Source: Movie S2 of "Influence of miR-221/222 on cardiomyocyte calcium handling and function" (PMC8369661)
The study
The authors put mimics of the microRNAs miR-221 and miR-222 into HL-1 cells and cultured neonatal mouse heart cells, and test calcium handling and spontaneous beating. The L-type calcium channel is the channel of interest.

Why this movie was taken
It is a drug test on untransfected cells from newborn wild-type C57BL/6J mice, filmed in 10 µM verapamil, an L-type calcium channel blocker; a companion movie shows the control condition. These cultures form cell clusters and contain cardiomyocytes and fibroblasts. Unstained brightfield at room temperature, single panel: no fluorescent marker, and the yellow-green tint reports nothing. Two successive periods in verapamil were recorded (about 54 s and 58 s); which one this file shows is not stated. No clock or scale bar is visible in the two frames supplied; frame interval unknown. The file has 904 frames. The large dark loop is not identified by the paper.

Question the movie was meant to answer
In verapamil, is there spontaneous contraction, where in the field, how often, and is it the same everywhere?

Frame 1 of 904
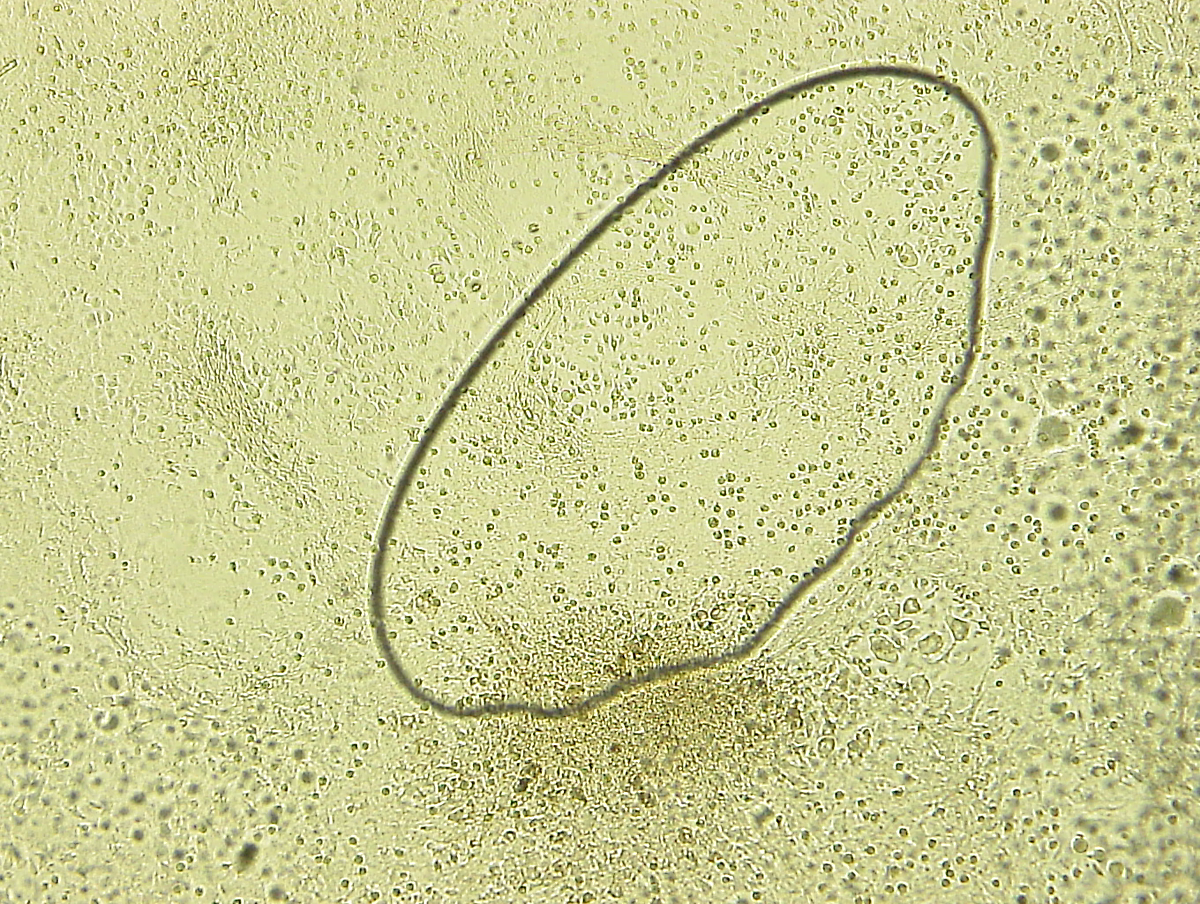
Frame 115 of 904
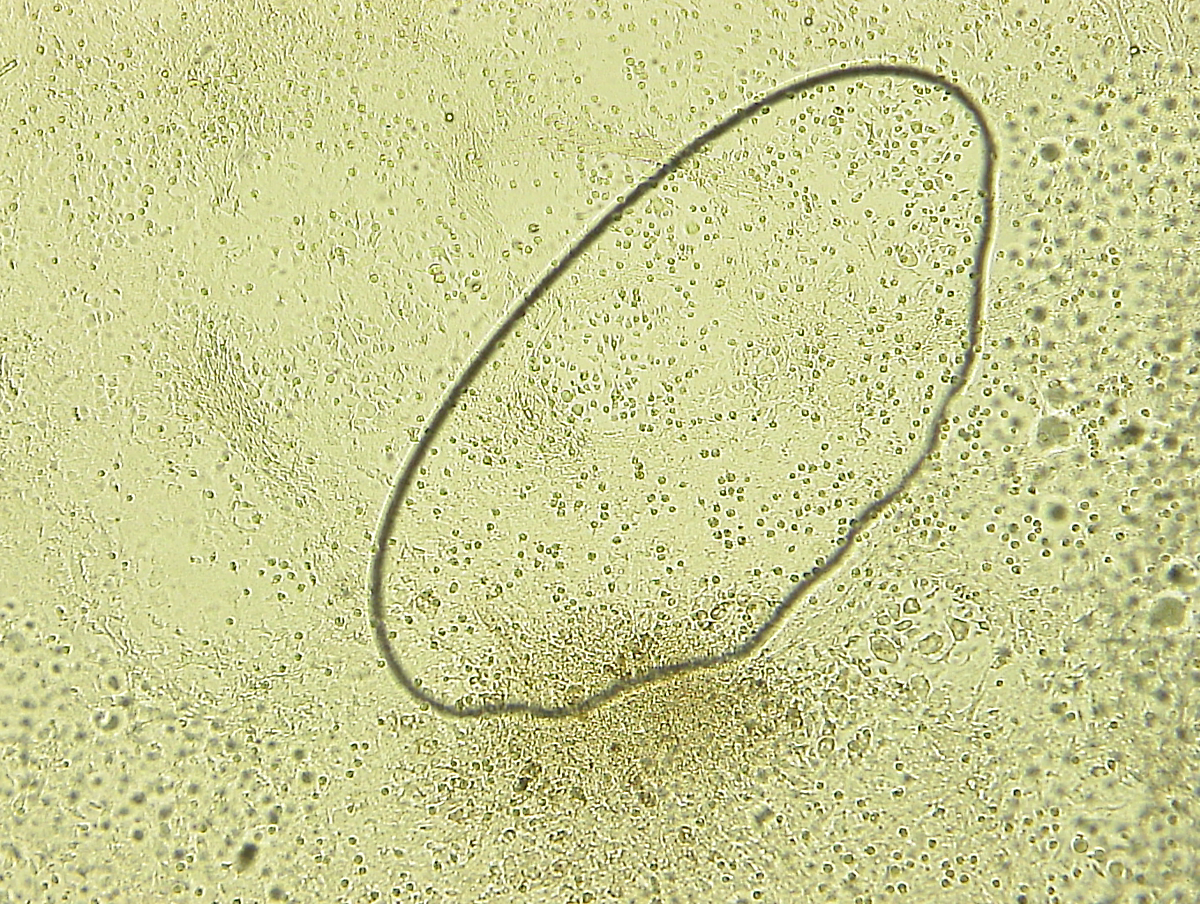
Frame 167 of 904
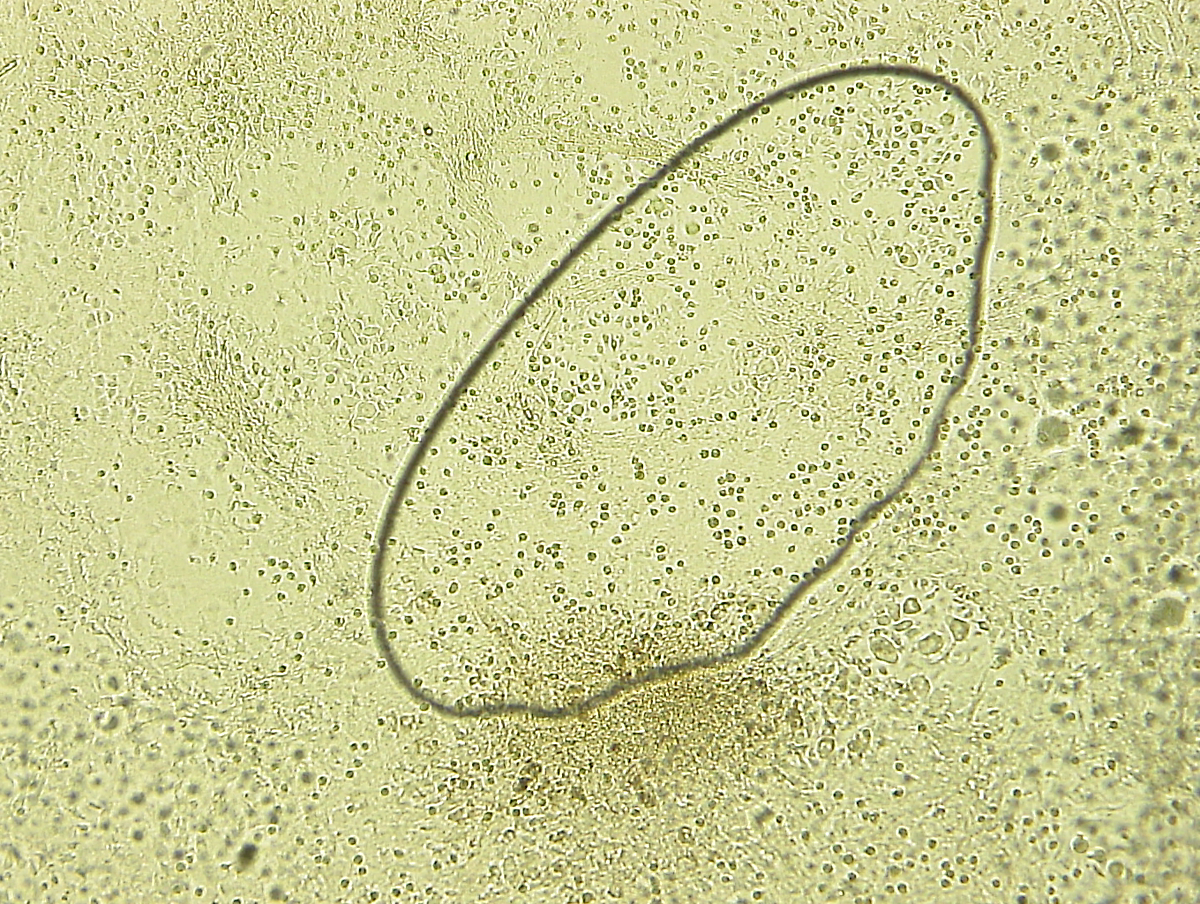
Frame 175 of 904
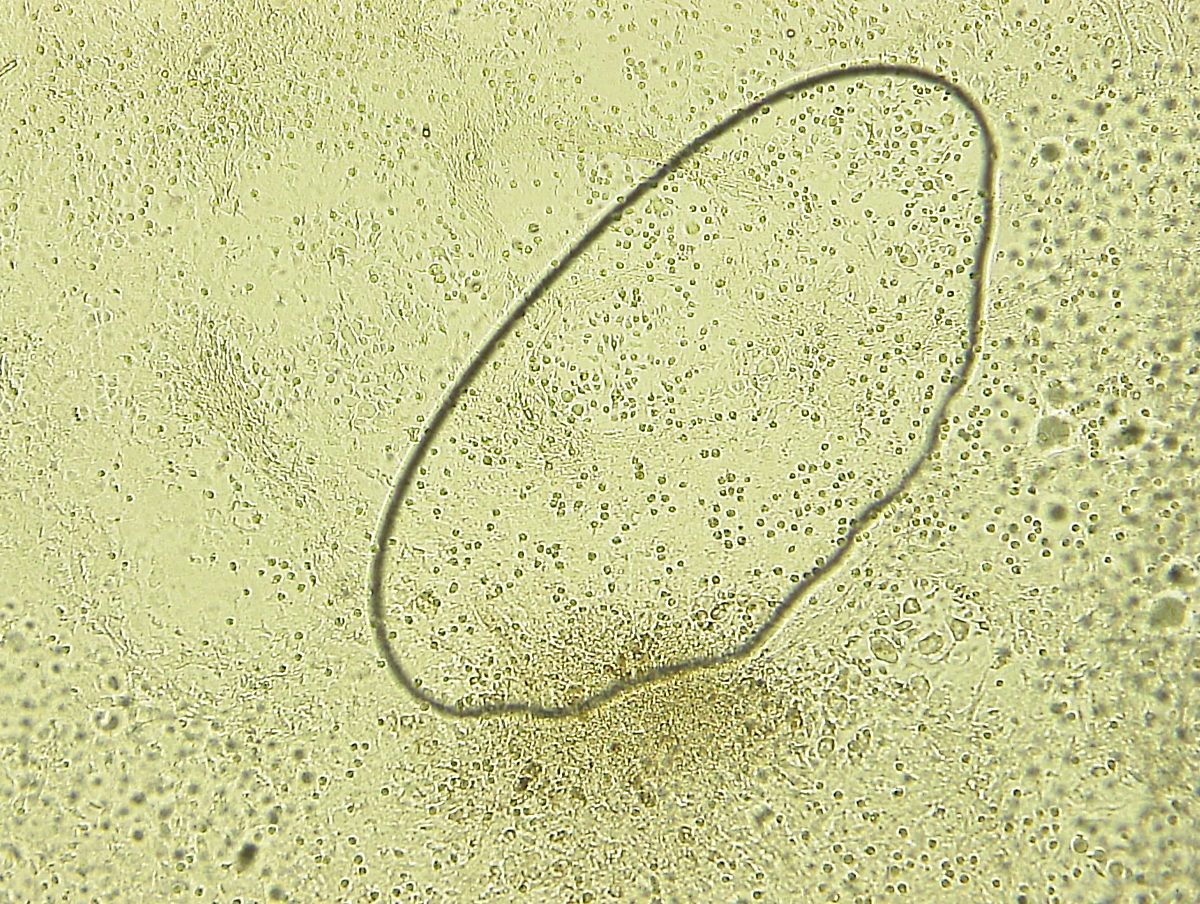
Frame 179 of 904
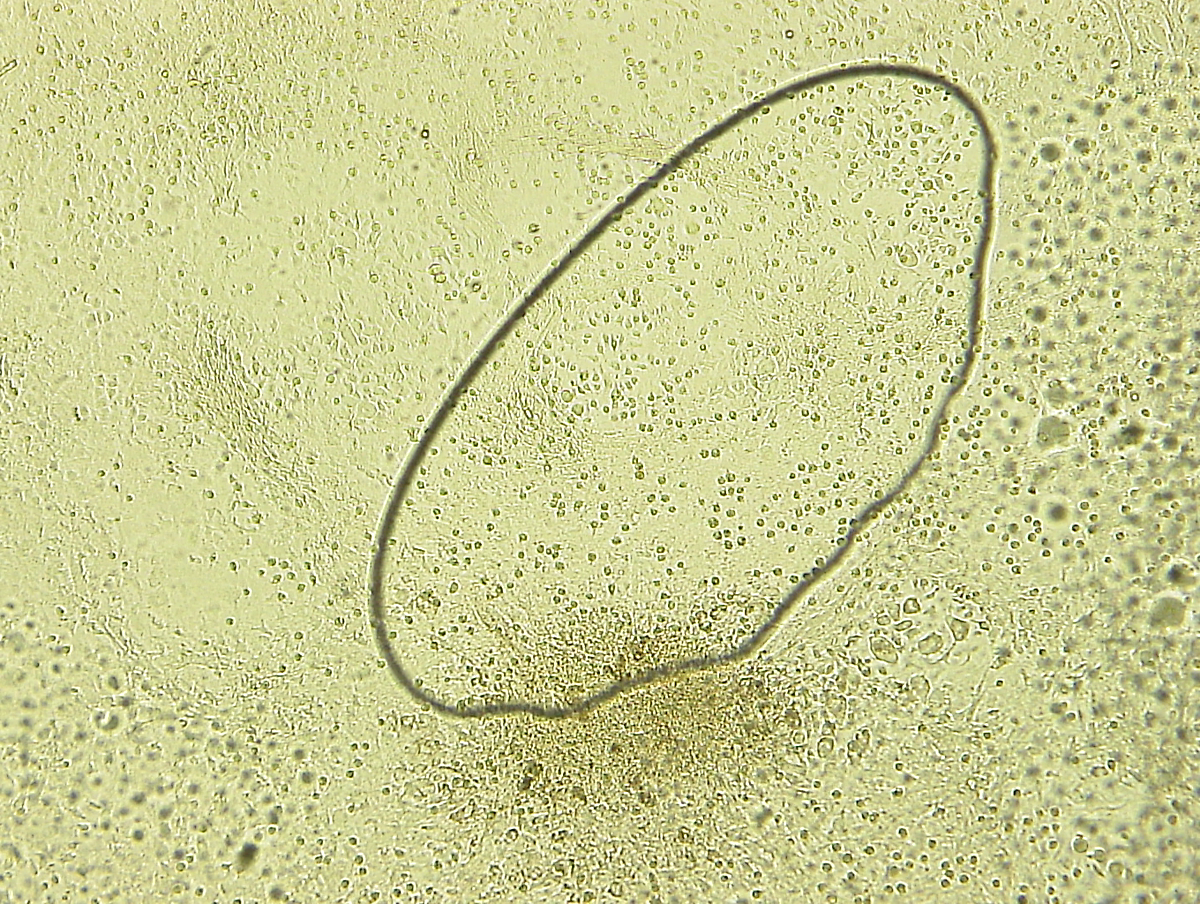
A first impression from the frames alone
Two contractile groups in one dish differ in sensitivity to verapamil: the cluster keeps beating and the strand is silent. Seen here: the cluster converges on its centre and recoils dozens of times, while the strand never shortens or recoils. From my summary's comparison with the untreated companion movie, which appears to show the same field: the strand beat there at its own, slightly faster rhythm, so it contains contractile cells. Established: verapamil blocks L-type channels, which normally trigger sarcoplasmic reticulum release. Inference: the cluster may have a drive that depends less on L-type current (T-type current, spontaneous sarcoplasmic reticulum release, sodium-driven pacemaking), or drug may reach the inside of a thick cluster more slowly. The strand may instead still be electrically active without visible shortening. A dish-wide beat count would hide this split.

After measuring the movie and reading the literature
Verapamil silences small heart-cell groups, not the largest
In one dish of newborn mouse heart cells given the calcium-channel blocker verapamil, the largest of ten marked groups keeps beating while the other nine are still or fall still, and the authors themselves report that the block depends on cluster size.

What cannot be tested comes first: there is one verapamil movie of one dish, with no solution-change control, no washout and no voltage or calcium signal. The cause is therefore inference.

In culture, newborn mouse heart cells gather into beating groups. The authors marked ten in this field: a large dense cluster, and nine smaller ones including the strand across the loop. The first reader said that in verapamil the cluster beats on and the strand is silent. That is right. The cluster gives 48 strong beats (74 peaks with small after-bounces). The strand stays at rest level, and its motion at cluster beats averages zero within error. Artificial motion of 0.2 half-resolution pixel added to these frames was always found, against a median 0.35 in the strand's control beats; a twitch below about 40% of normal could escape.

In the control movie of the same field the strand beat 47 times, regularly, in step with two neighbours but not the cluster (28% coincidence, chance 33%). So it is beating tissue with its own rhythm. Its usual interval is shorter (1.11 vs 1.24 s), but the cluster's double beats make the totals similar (47 vs 50).

"Two groups of different sensitivity" is too simple. By about sample 135 (file frame ~271) all nine smaller groups are at floor level, though two were weak even in control. Three outlying patches fade during the movie; two of these matched the cluster beat for beat in control and are still in step early on. Early windows hold only 3, 4 and 6 beats, and a field-wide disturbance falls in the middle of the fading. The cluster turns to bursts with pauses and has fewer peaks late; its strong beats are not steady (4.4, 3.3, then about 5, then 3.0). Late on its rim loses more motion than its inner part. This fits a block still developing and reaching thin tissue first, but does not separate slow drug entry from a larger reserve. Against it, a no-drug movie of another dish also shows uneven regions. An alternative pacemaker current cannot be judged in brightfield.

The source paper already has the finding: Figure S1 is titled "Contraction-inhibiting effect of verapamil depends on neoCM cluster size" (legend read, plot not viewable). The main-text passages read say only that verapamil blocks contractions. Related papers report network-shape-dependent drug responses and engineered strips beating on in verapamil. What is left is the fading of three patches in one dish, a minor addition. Interest is low: real, measured, already reported.

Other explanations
Probabilities overlap.
1. Delayed drug entry into a thick cluster. FOR: outlying patches go first; fewer cluster peaks late; comparing the last window with samples 200-360, motion fell to about 70% within radius 80 half-res px but to 58%, 48% and 30% in the rings beyond, i.e. the rim lost more. AGAINST: rim motion is small and partly transmitted; within radius 80 there is no core/edge difference; thickness unknown. About 35%.
2. Different ion-channel drive in the cluster (T-type, SR release, If). FOR: the paper notes neonatal cells express HCN, T-type and Cav1.3 channels and a calcium clock. AGAINST: patches following the cluster's rhythm fall silent anyway. Untested; about 15%.
3. Strand still electrically active without visible shortening. Brightfield cannot test it; ROIs 7 and 9 fade while in step, as uncoupled contraction would. About 35% for the strand.
4. Strand motion in control was passive tugging by the cluster. AGAINST: 28% coincidence, chance 33%, and the strand moves as much as or more than ROIs 3 and 5, which share its rhythm. <5%.
5. Different dish. AGAINST: same loop, landmarks, ROI numbering. <1%.
6. Time, cooling or the solution change itself. FOR: no vehicle control; uneven detection without drug in Movie S3, one of whose regions goes 10, 13, 5 by thirds. AGAINST: nine of nine small groups stop here. About 15%.
7. Focus or position change hiding the strand. AGAINST: injected motion is recovered in the same pixels. <3%.

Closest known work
Nearest: PMC8369661 (source; opened): same dish, same conclusion of cluster-size-dependent block. Left as new: only the within-movie fading of 3 outlying ROIs, the strand's independent control rhythm and the cluster's bursting, none found in the text or legends read; the unseen S1 plot may contain part of it.
PMC10143097 (opened, passages): network size and shape alter cardiomyocyte drug responses; verapamil only as future work.
PMC10693443 (opened, passages): 3D-printed human cardiac strips keep beating in verapamil, faster and weaker; no sizes compared in one dish.
PMC3412095 (opened, passages): 5-10 uM verapamil or nifedipine used to arrest neonatal rat myocytes; agrees with the silent groups.
PMC8886216 (opened, passages): regions of one culture with separate rhythms; no verapamil test in the passages.
PMC8178324 (opened, passages): steadier beating with more cells; no verapamil in the passages.
PMC6773847 (opened, passages): no matching result in the passages.

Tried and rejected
First principal-component traces were dominated by the disturbance at samples ~76-95, so I used deviation from a rolling rest image and excluded that window for the small ROIs. Passive dragging of the strand: tested, rejected. Core-only survival: within radius 80 no difference; beyond it the rim lost more, so my first wording, "similar proportion across radii", was too strong and is corrected. Which verapamil period this is: not settled. Not run: size ordering of the small groups; inspection of the crossing at sample 137. Cannot be run: vehicle control, washout, second dish. Two script runs failed on coding errors.

